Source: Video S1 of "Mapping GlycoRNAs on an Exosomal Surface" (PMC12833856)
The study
The authors label sugars and RNA on the outer surface of exosomes (small vesicles of endosomal origin) released by skin keratinocytes, and ask whether these surface molecules matter for communication with macrophages.

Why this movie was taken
It is one of a set of live-cell confocal movies comparing enzyme-treated and untreated exosomes. Murine keratinocyte-derived exosomes were treated with PNGase F, an enzyme that cuts off N-linked glycans, stained with the membrane dye ExoGlow, and incubated with murine proinflammatory macrophages. The companion movie, Video S2, uses exosomes without PNGase F. The frames show a single panel: a grey transmitted-light-type image of the cells with small red specks, presumably the ExoGlow signal (the text given does not state its colour). There are 300 frames; the time interval and total duration are not stated and no clock is printed. Scale bar 10 µm.

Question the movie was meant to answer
What happens to the ExoGlow signal in and around the macrophages over time when the exosomes have been treated with PNGase F?

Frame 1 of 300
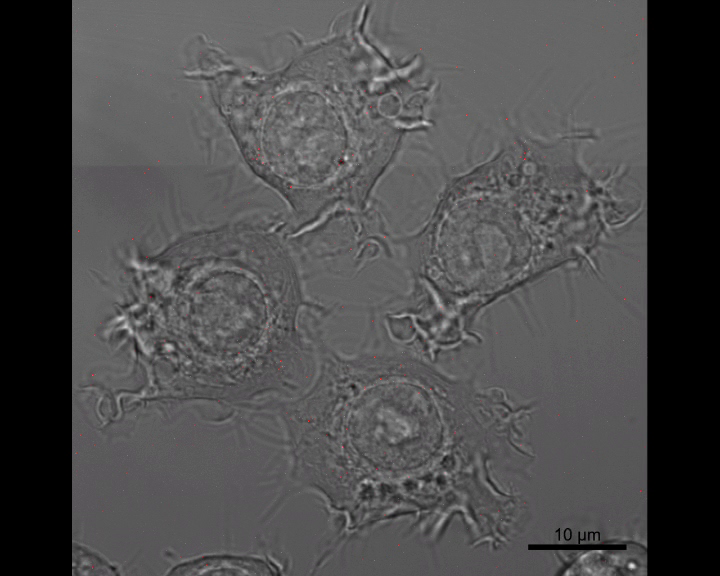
Four macrophages are spread on the substrate and look alive and active at their margins, but they carry little ExoGlow signal so far. Macrophages sample their surroundings with actin-driven ruffles and filopodia, enclosing fluid and particles in vesicles that pass to endosomes and lysosomes. Here folded ruffles crowd the cell edges, fine processes reach onto the substrate, and a round clear vacuole beside the upper cell's ruffles may be a macropinosome. Dark granules lie beside the lowest cell's nucleus, probably endolysosomes or ingested material. The large nuclei with intact outlines and the flat cell bodies give no sign of death.

The added keratinocyte exosomes are membrane vesicles too small to resolve, so each could appear only as a speck. PNGase F should have removed N-glycans from their surface, though the movie cannot show how completely. In other work the same treatment halved vesicle uptake by endothelial cells [PMC9455930] but raised vesicle binding in several other cell lines [PMC6695415], so the outcome here is a real question.

Faint specks, presumably ExoGlow, lie over the cytoplasm and around the nuclei but also in cell-free areas. Some of the smallest may be detector noise, and one focal plane cannot separate surface-bound from internalised exosomes. This is the baseline for any later accumulation.

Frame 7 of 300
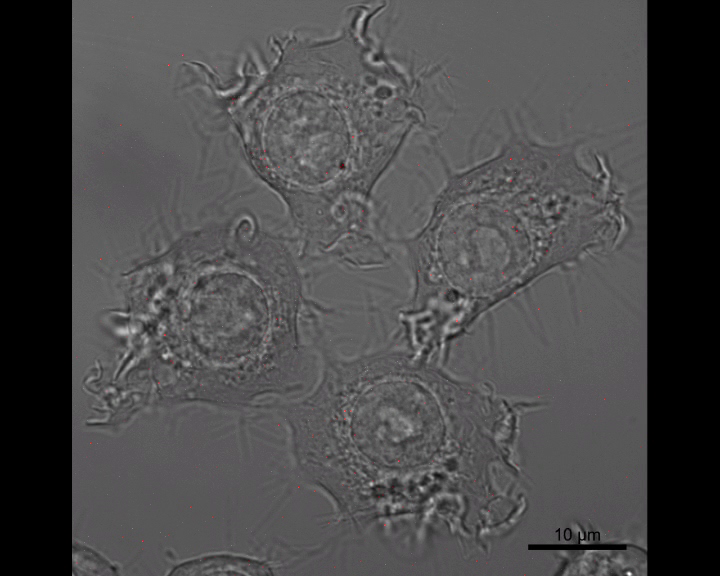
The macrophages spent this interval remodelling their edges while the cell bodies and nuclei stayed in place, so they are sampling their surroundings rather than migrating. The upper cell's ruffle facing its neighbours folded back and left a rounded, cup-like fold on the protrusion. The left cell raised a short ruffle at its margin that progressively curled into a hook. Actin polymerisation probably pushes these sheets out. Folds that close can trap fluid and any exosomes in it, but I cannot see either one seal. Near the upper cell's ruffles, smaller, darker vacuoles now lie where the clear one was. It may be shrinking as a macropinosome matures, though a focus shift could also explain this.

ExoGlow shows no net rise, but it is not scattered at random. Taken over these frames, specks concentrate in the cytoplasm around all four nuclei and are several-fold sparser over the nuclei and in the open medium. The same sites keep lighting up, most clearly a patch beside the upper nucleus and a dark granule on its other side that is marked in every frame. This suggests retained material already present, probably endolysosomal, or autofluorescence. Most isolated specks outside the cells do not persist, as expected of noise or freely diffusing exosomes.

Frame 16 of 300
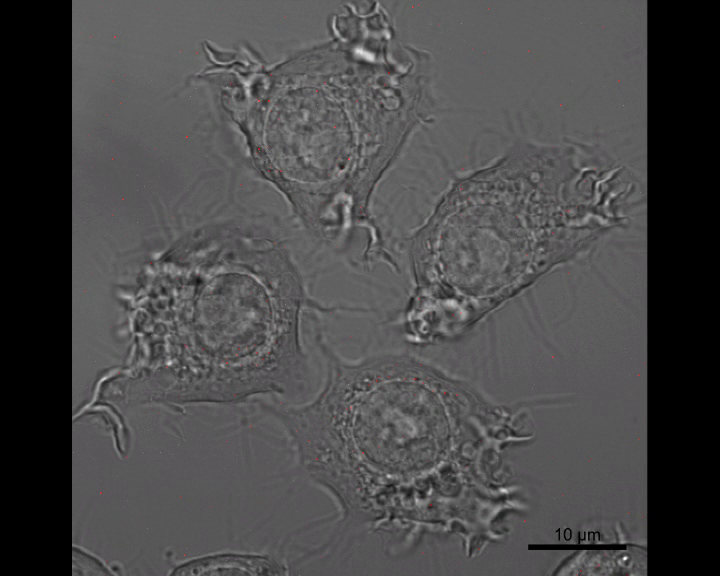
The macrophages are taking their ruffles down and rebuilding them, a cycle that in other macrophages feeds macropinocytosis. On the upper cell, the cup-like fold closed down into a compact ridge, and the broad sheet at the protrusion's tip narrowed into a thin, branched process, probably as actin disassembled and the membrane was drawn back. The left cell's hook folded down and was gone within a few frames. Small dark bodies lay beneath it as it collapsed and could be new macropinosomes, though I saw no sealing. That cell's opposite side is now crowded with rounded profiles, and the right cell's end nearest the lowest cell has gathered into a similar cluster, either vacuoles or folds seen end-on.

The upper cell's vacuole looks clear again, so its earlier darkening was more likely focus than shrinkage.

ExoGlow still shows no clear rise despite this vigorous ruffling. Specks keep returning to the same dark granule and patch beside the upper nucleus, supporting a retained source there, either endolysosomal cargo or autofluorescence.

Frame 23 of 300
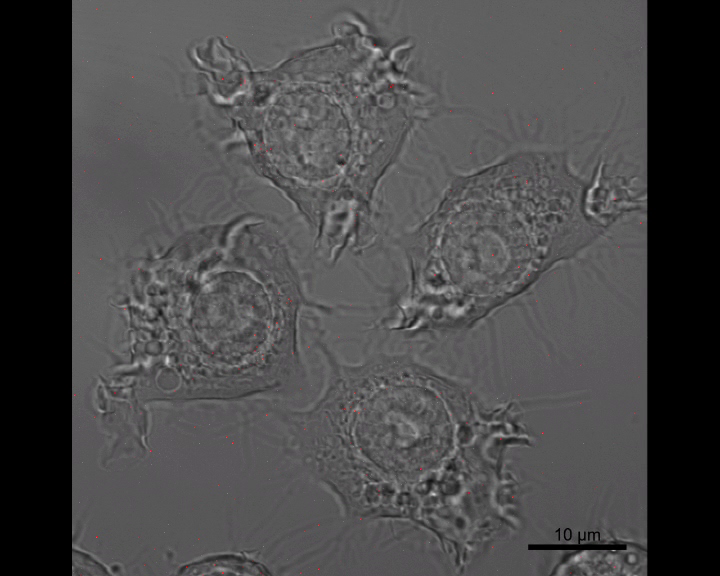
The macrophages are still cycling their ruffles, now with better signs that some membrane ends up as vacuoles. The upper cell drew back its branched process, then unfolded a looped, cup-like sheet in its place within a few frames; this has since crumpled. A dark, rounded body appeared at its base and may be a new macropinosome, although I cannot see a cup seal. The left cell's forked process collapsed into a thin sheet while a new ruffle rose on the opposite margin.

A round vacuole in the left cell, barely outlined before, is now sharp and stays put. Rounded profiles also fill more of the right cell's cytoplasm, probably endocytic vacuoles, though a focus shift could exaggerate the increase.

ExoGlow shows no clear overall rise. Specks recurred beside the upper cell's rebuilding protrusion, then faded from there by now, so exosomes may have touched it without detectable accumulation. The dark granule and patch beside its nucleus keep returning signal.

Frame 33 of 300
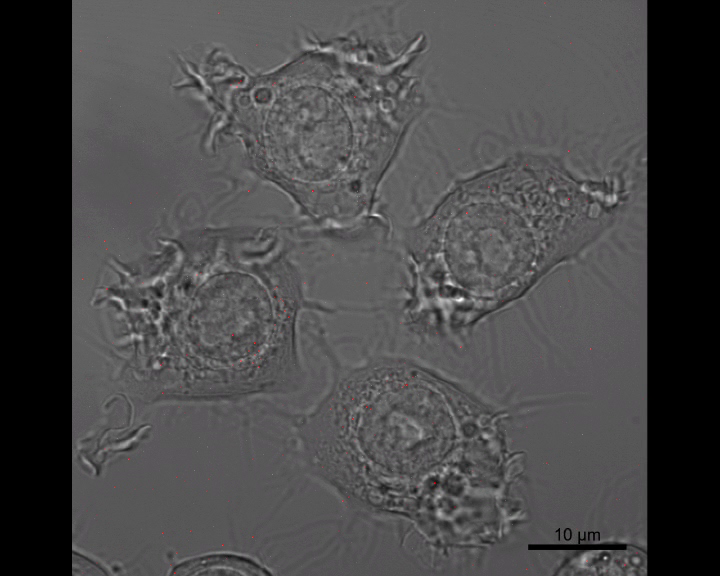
The macrophages are still turning over ruffles, and the upper cell now shows better candidates for macropinosomes. Its crumpled sheet spread into a fringed fan, rounded into a cup, then flattened against the cell tip. The dark body at its base outlasted that collapse and shifted slightly inward, as expected of an internalised vesicle, though its sealing was not seen. On the other side of the nucleus, a dark smudge at the base of another ruffle resolved early into two round vacuoles that persist; focus may have helped reveal them.

The left cell pushed a thin sheet outward, whose folded edge now looks almost detached. Its round vacuole has vanished, by shrinking, fusing or leaving focus. The right cell's rounded profiles are less distinct, so their earlier increase may have been focus.

ExoGlow specks clustered beside the upper cell's dark body as the cup flattened, then faded, and the nearby granule also dimmed. This could be exosome contact or brief uptake, but there is no clear overall accumulation.

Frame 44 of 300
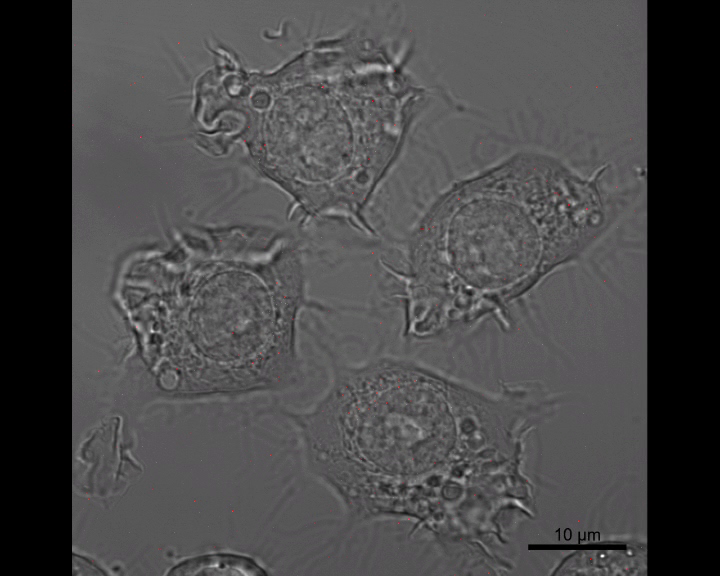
The macrophages are still folding ruffles into possible cups, and several vacuoles are now distinct enough to support ongoing macropinocytosis. Beside the upper cell's paired vacuoles, branched processes broadened into a rounded sheet, which then curled back on itself and nearly enclosed a pocket. The larger vacuole there persists, and the dark body near the opposite tip now shows a clear rim, strengthening the case that it is a macropinosome. The right cell spread one ruffle cluster into a looped sheet while its other end drew in around rounded vacuoles.

A round vacuole appeared almost at full size in the left cell within two frames and stayed. It may be the one I thought had vanished, returning to focus. The detached-looking sheet keeps reshaping, so it is probably still connected to living cytoplasm, perhaps a cell outside the field.

ExoGlow is now thinning rather than building up. Specks around the four nuclei are about a fifth fewer than at the start, and the upper cell's dark granule is marked in only about a third of frames, though it remains visible. Bleaching, loss of labelled cargo or a focus shift could each do this. The large vacuoles show no sustained label, so fluid uptake is not visibly concentrating exosomes.

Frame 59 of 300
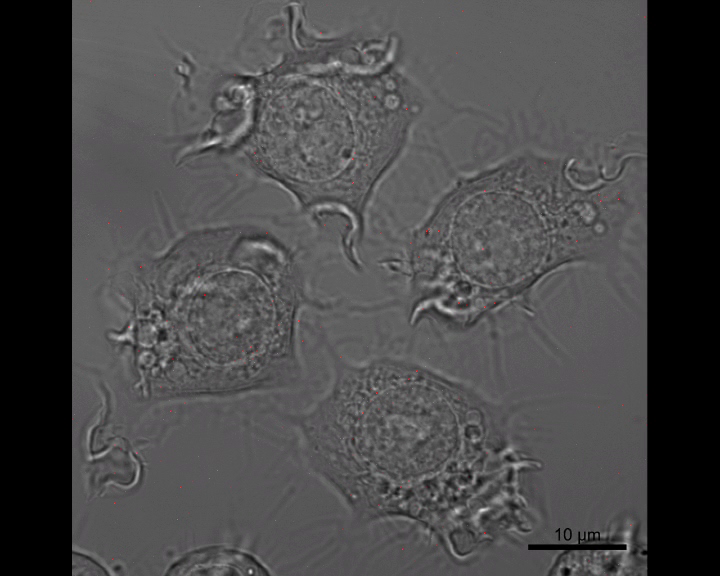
The macrophages are now losing some of their candidate macropinosomes while ruffling continues, as expected if these compartments turn over. On the upper cell, the curled sheet crumpled against the cell body within a few frames, and a new pointed process then grew from the same site. The large vacuole beside it faded as that margin drew in, and the rimmed body near the opposite tip paled and vanished too. Shrinkage by membrane and fluid export, or fusion, is possible, but both could have left focus, so their fate is open.

The left cell flattened most of its ruffles, then raised one arched, cup-like fold on the smoothed margin. The right cell unfurled a long, wavy sheet beside two round vacuoles that persisted through most of the interval, the steadiest macropinosome candidates now.

ExoGlow has all but left the dark granule beside the upper nucleus, marking it in about one frame of fifteen although the granule itself is still there. Specks still recur at the patch across that nucleus and around the left and lowest nuclei. Fading at a fixed structure fits bleaching, or cargo that is broken down or moved on, and is the opposite of build-up. Neither the new vacuoles nor the collapsing ruffles gain lasting label.

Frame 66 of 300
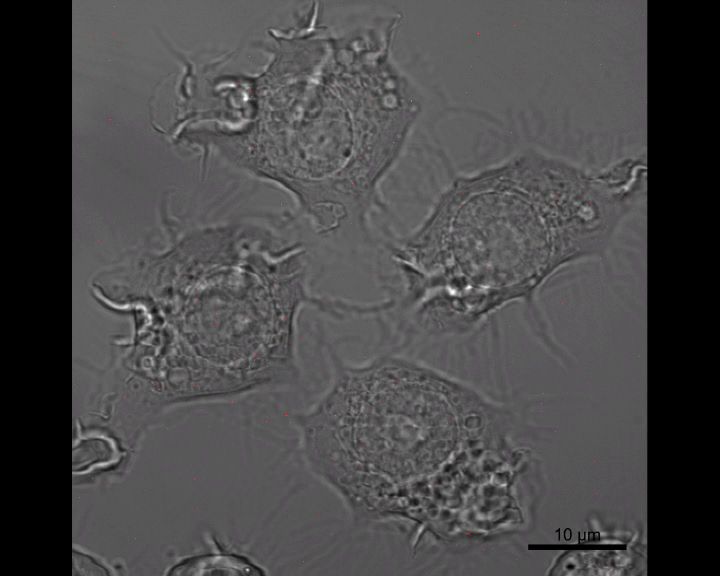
The macrophages are collapsing several ruffles at once, and the lowest cell shows how that may turn into vacuoles. Its tangle of upright folds sank within a few frames into a crowd of rounded profiles, as expected if folds trap fluid in many macropinosomes, though folds lying back on the cell could look similar. On the upper cell's protrusion, the arched ruffle shortened, curled into a loop and flattened to a faint, irregular ring; it may have closed a cup or simply subsided. Another ruffle swung from that cell's margin across its nucleus, so it probably folded over the dorsal surface.

The left cell lost its arched fold, then pushed out a pointed process nearby. A faint thin lamella now seems to join it to the detached-looking sheet, making a neighbour outside the field less likely. The right cell lost the smaller of its paired vacuoles.

ExoGlow specks recurred at the upper nucleus's patch but thinned by now, and the crowded profiles hold no clear label.

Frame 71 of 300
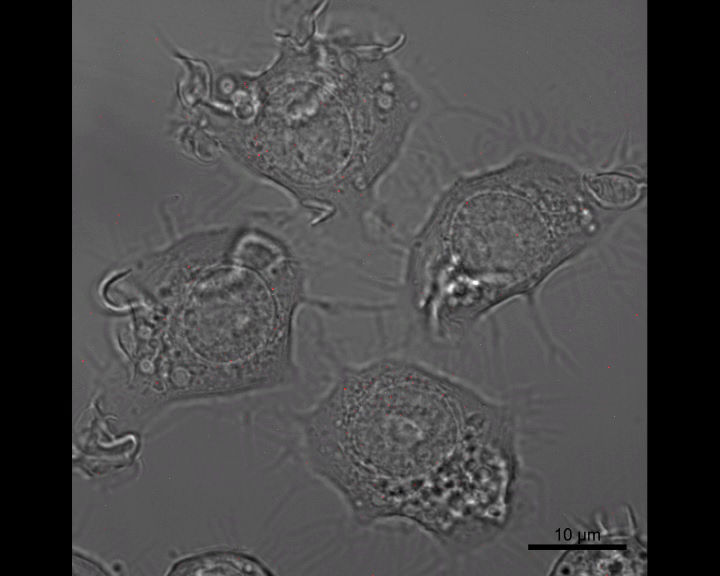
The macrophages now give their clearest sequence from ruffle to vacuole. On the upper cell, the tightly curled ruffle beside the nucleus resolved within two or three frames into round, rimmed vacuoles, which stayed at the site as the surrounding folds thinned. This is probably membrane closing around fluid to form macropinosomes, although already formed vacuoles may simply have been uncovered. The irregular ring on that cell's protrusion instead rose again as a hooked fold and left no vacuole, so it more likely subsided than sealed.

The lowest cell drew in its remaining spikes and smoothed its margin, yet kept its crowd of rounded profiles, favouring vacuoles over folds lying flat. The left cell raised another arched cup, while the right cell curled one ruffle into a closed-looking oval and spread a smooth edge at its opposite end.

ExoGlow specks kept returning at the patch beside the upper nucleus and near its dark granule. The new vacuoles gained no lasting label, so vigorous apparent fluid uptake still brings no clear exosome accumulation.

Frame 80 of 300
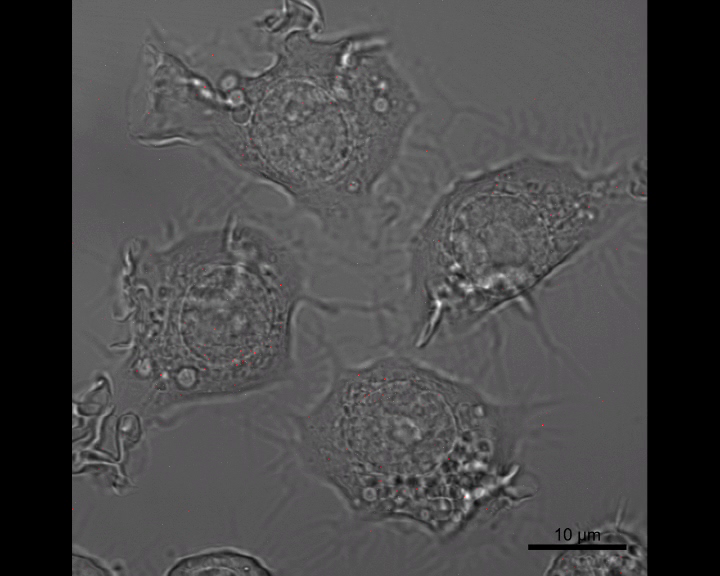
The macrophages are still turning ruffles into spreading membrane and possible vacuoles, and the lowest cell now supports the vacuole reading. Its crowded profiles opened out into separate, rimmed, round bodies near the margin, more like macropinosomes than folded membrane, while a new spiked ruffle rose beside them. On the upper cell, a thin lamella spread from the protrusion tip within a few frames, probably by actin polymerisation, then began to fold at its edge. The vacuoles beside its nucleus outlasted this change. Another round profile, inside a curled ruffle on the far side, vanished as that ruffle straightened, so it may have been an open cup.

The left cell's arched cup narrowed to a single fold. The right cell's closed-looking oval shrank and disappeared without leaving a clear vacuole, suggesting collapse rather than sealing.

ExoGlow specks recurred between the left cell's two persistent vacuoles, perhaps from retained endosomal material. Those along its nucleus, on the flank facing the lowest cell, have returned to the same crescent since the start, so they too look retained rather than newly bound. Specks among the lowest cell's vacuoles are too brief to establish accumulation.

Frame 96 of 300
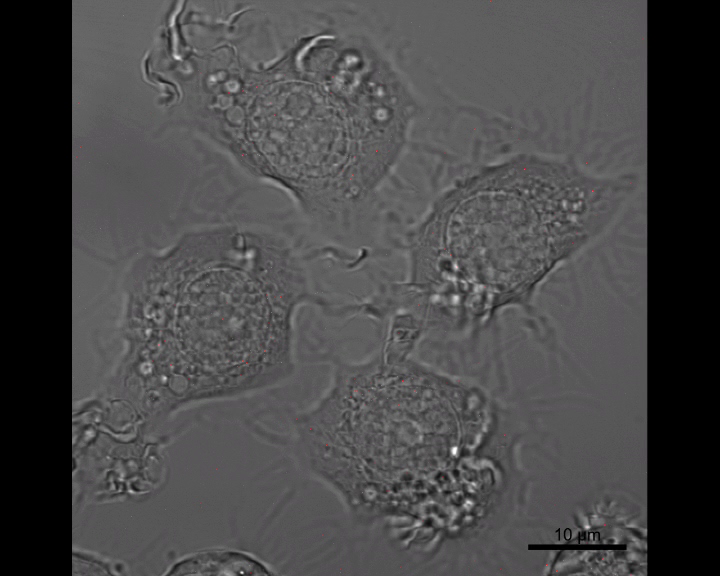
The macrophages are folding more ruffles back into their cell bodies, and the upper cell is gaining vacuoles on both sides of its nucleus. Its spreading lamella buckled quickly into narrow, wavy folds, while the vacuoles near its base grew from a few to a cluster. Across the nucleus, a long ruffle shortened and sank, leaving rounded bodies beside a new curved fold. Macropinosome formation is the likeliest reading, though focus could add some profiles.

The right cell's pointed ruffle retracted into rounded profiles as the lowest cell raised a process toward it. The two came very close, then the process curled and opened into an upright sheet, so they may have touched briefly. The lowest cell's spiked ruffle also curled inward over its persistent vacuoles.

ExoGlow specks kept returning to the crescents beside the lowest and left nuclei and to a small dark body near the left cell's vacuoles. These sites hold a lasting source, yet the whole signal is fading: specks around the four nuclei are about two fifths fewer than at the start, and those in the open medium have fallen at least as far. The growing vacuole clusters hold no lasting label, so uptake of treated exosomes remains undemonstrated.

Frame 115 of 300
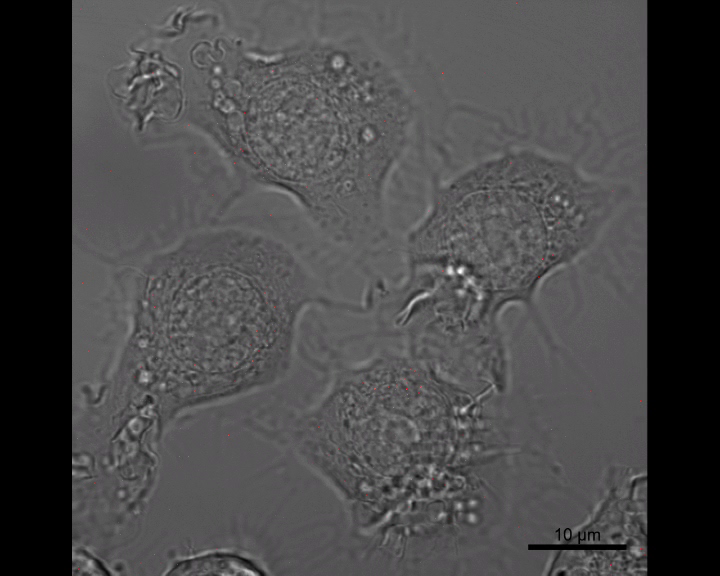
The right macrophage pushed new membrane across the gap to the lowest cell. Its rounded profiles gave way to a spike that lengthened quickly, then a thin lamella with a pointed edge spread beside it, probably driven by branched actin. The lamella's margin now meets or overlaps a forked spike from the lowest cell, which had already lost its own process in this gap. This could be contact sensing, but overlap in height would look the same.

The left cell's detached-looking sheet gained rounded vacuoles among its folds, then narrowed into an extension continuous with the cell body. It therefore very probably belongs to that cell, and the vacuoles may be macropinosomes formed there. The upper cell's protrusion crumpled into a rosette, while the chain of vacuoles behind it persisted.

ExoGlow keeps to its established places: the lowest nucleus's flank facing the left cell, the left nucleus's flank facing the lowest cell, the upper cell's patch, and a small dark body beside the left cell's vacuoles. That is compatible with perinuclear retention, at a level still about two fifths below the start. Striping along the lowest cell's flank is probably scan motion, so I would not read new vacuoles there.

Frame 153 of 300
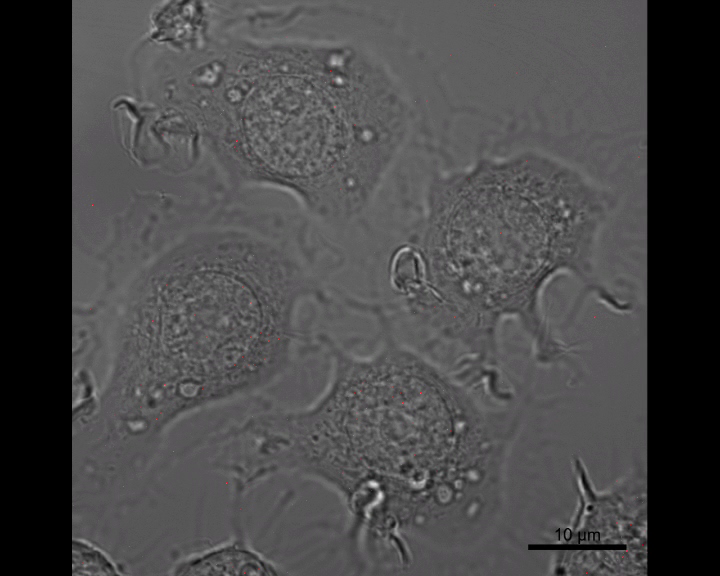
The macrophages are converting ruffled regions into flatter cytoplasm holding separate vacuoles, as expected when macropinosomes form and then mature. In the lowest cell, the crowded profiles thinned gradually into a few rimmed, round bodies as a faint, thin lamella spread around that flank. A fold on its lower margin then curled into a tight loop. The left cell's folded extension gave way quickly to a row of vacuoles, which then thinned. The large vacuole nearer its nucleus was there before the row formed, so it is not evidence that the row's vacuoles moved in and fused; they may have shrunk or left focus.

The right cell's bright cluster sank early to a few bodies, while its ruffling shifted outward to the lamella's edge. That edge folded back and the lowest cell's spike disappeared, so any contact was brief.

ExoGlow specks marked a small dark body at the inner end of the left cell's row in about two thirds of the early frames, and kept returning beside the left and lowest nuclei, which strengthens the case for retained sources, whether cargo or autofluorescence. Specks around the nuclei are now about half as many as at the start and those in the medium fewer still, as bleaching or loss of free exosomes would give. The rimmed vacuoles still hold no lasting label.

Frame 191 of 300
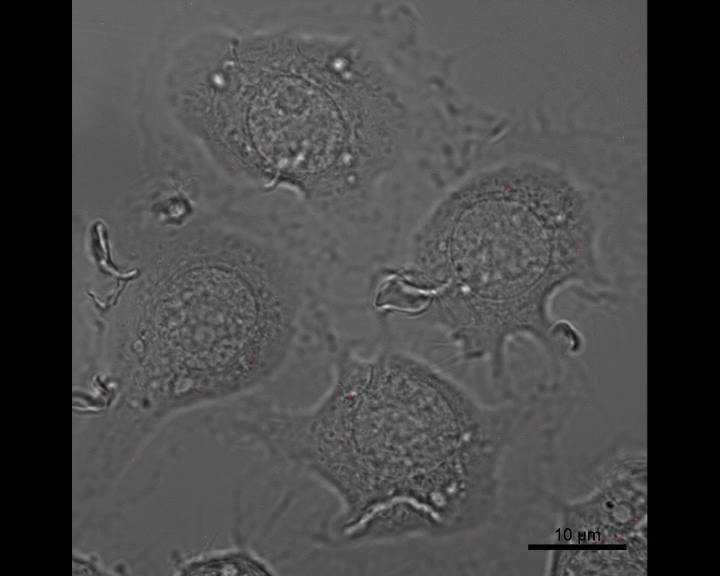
The macrophages are losing visible vacuoles while new ruffles fold over their upper surfaces, so fluid uptake and vacuole turnover probably continue together. The lowest cell's tight loop opened into upright spikes, folded inward late in the interval, and spread into a broad arch. Only a few rimmed vacuoles remain beside it; the others may have shrunk, fused or been hidden beneath the fold.

The upper cell raised a sheet at its margin that curled into a complete ring about 4 µm across, narrowed within about seven frames to about 2 µm, and then vanished without leaving a clear vacuole there. In other cells circular ruffles can close like a purse string [PMC8355319]. This ring may have closed and moved inward, but collapse fits equally well.

The right cell again sent folds across the gap to the lowest cell's margin before drawing back, so contact there may recur rather than be a single brief event.

ExoGlow specks recur near the right cell's bright perinuclear body on its outer side and at the left cell's nuclear flank, compatible with retained cargo or autofluorescence. A small ridge has risen over the lowest cell's labelled nuclear flank, so the speck beside it now needs no new uptake. Perinuclear signal stays at about half its starting level.

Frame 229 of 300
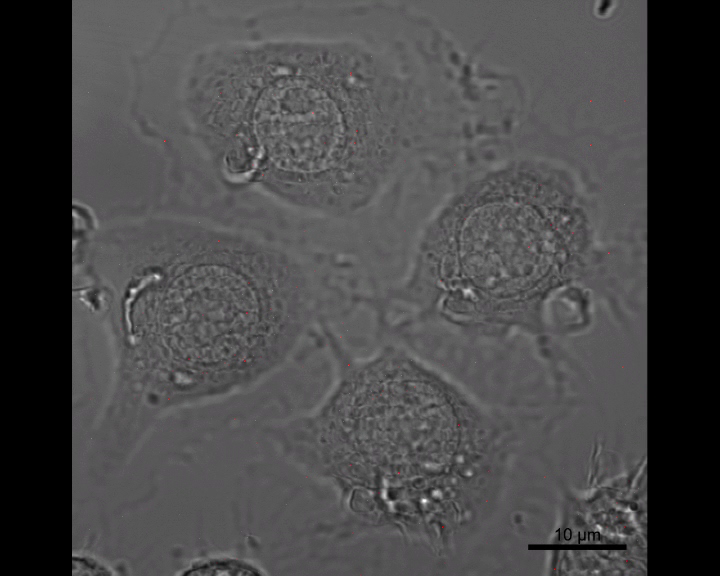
The macrophages are closing ruffles into compact loops at several margins, although much less membrane is now moving than at the start, so sampling continues at a lower pace. The right cell shows the cycle best: its large looped sheet rounded into a cup, tightened step by step to a small ring beside the nucleus, then subsided into a pointed fold. Actin-driven constriction and macropinosome closure would fit, but no separate vacuole clearly remains. That cell then quickly raised a second, ring-like cup on its opposite flank. The lowest cell's arch broke early into spikes and loops, leaving a tangle in which only some profiles look like vacuoles.

The upper cell folded a ruffle into a horseshoe beside a small bright body that was already at its nuclear margin. The left cell's peripheral ruffle swept inward and now arches over the cytoplasm beside its nucleus, hiding or replacing a persistent vacuole. The upper cell's wide, thin lamella became clearer, through spreading or a focus shift.

The lowest cell's small ridge disappeared early, but ExoGlow specks still recur on that nuclear flank, as they do beside the left and right nuclei, so these sources outlast the folds above them. The new cups gain no lasting label. Perinuclear signal is at its lowest, under half its starting level, so accumulation remains undemonstrated.

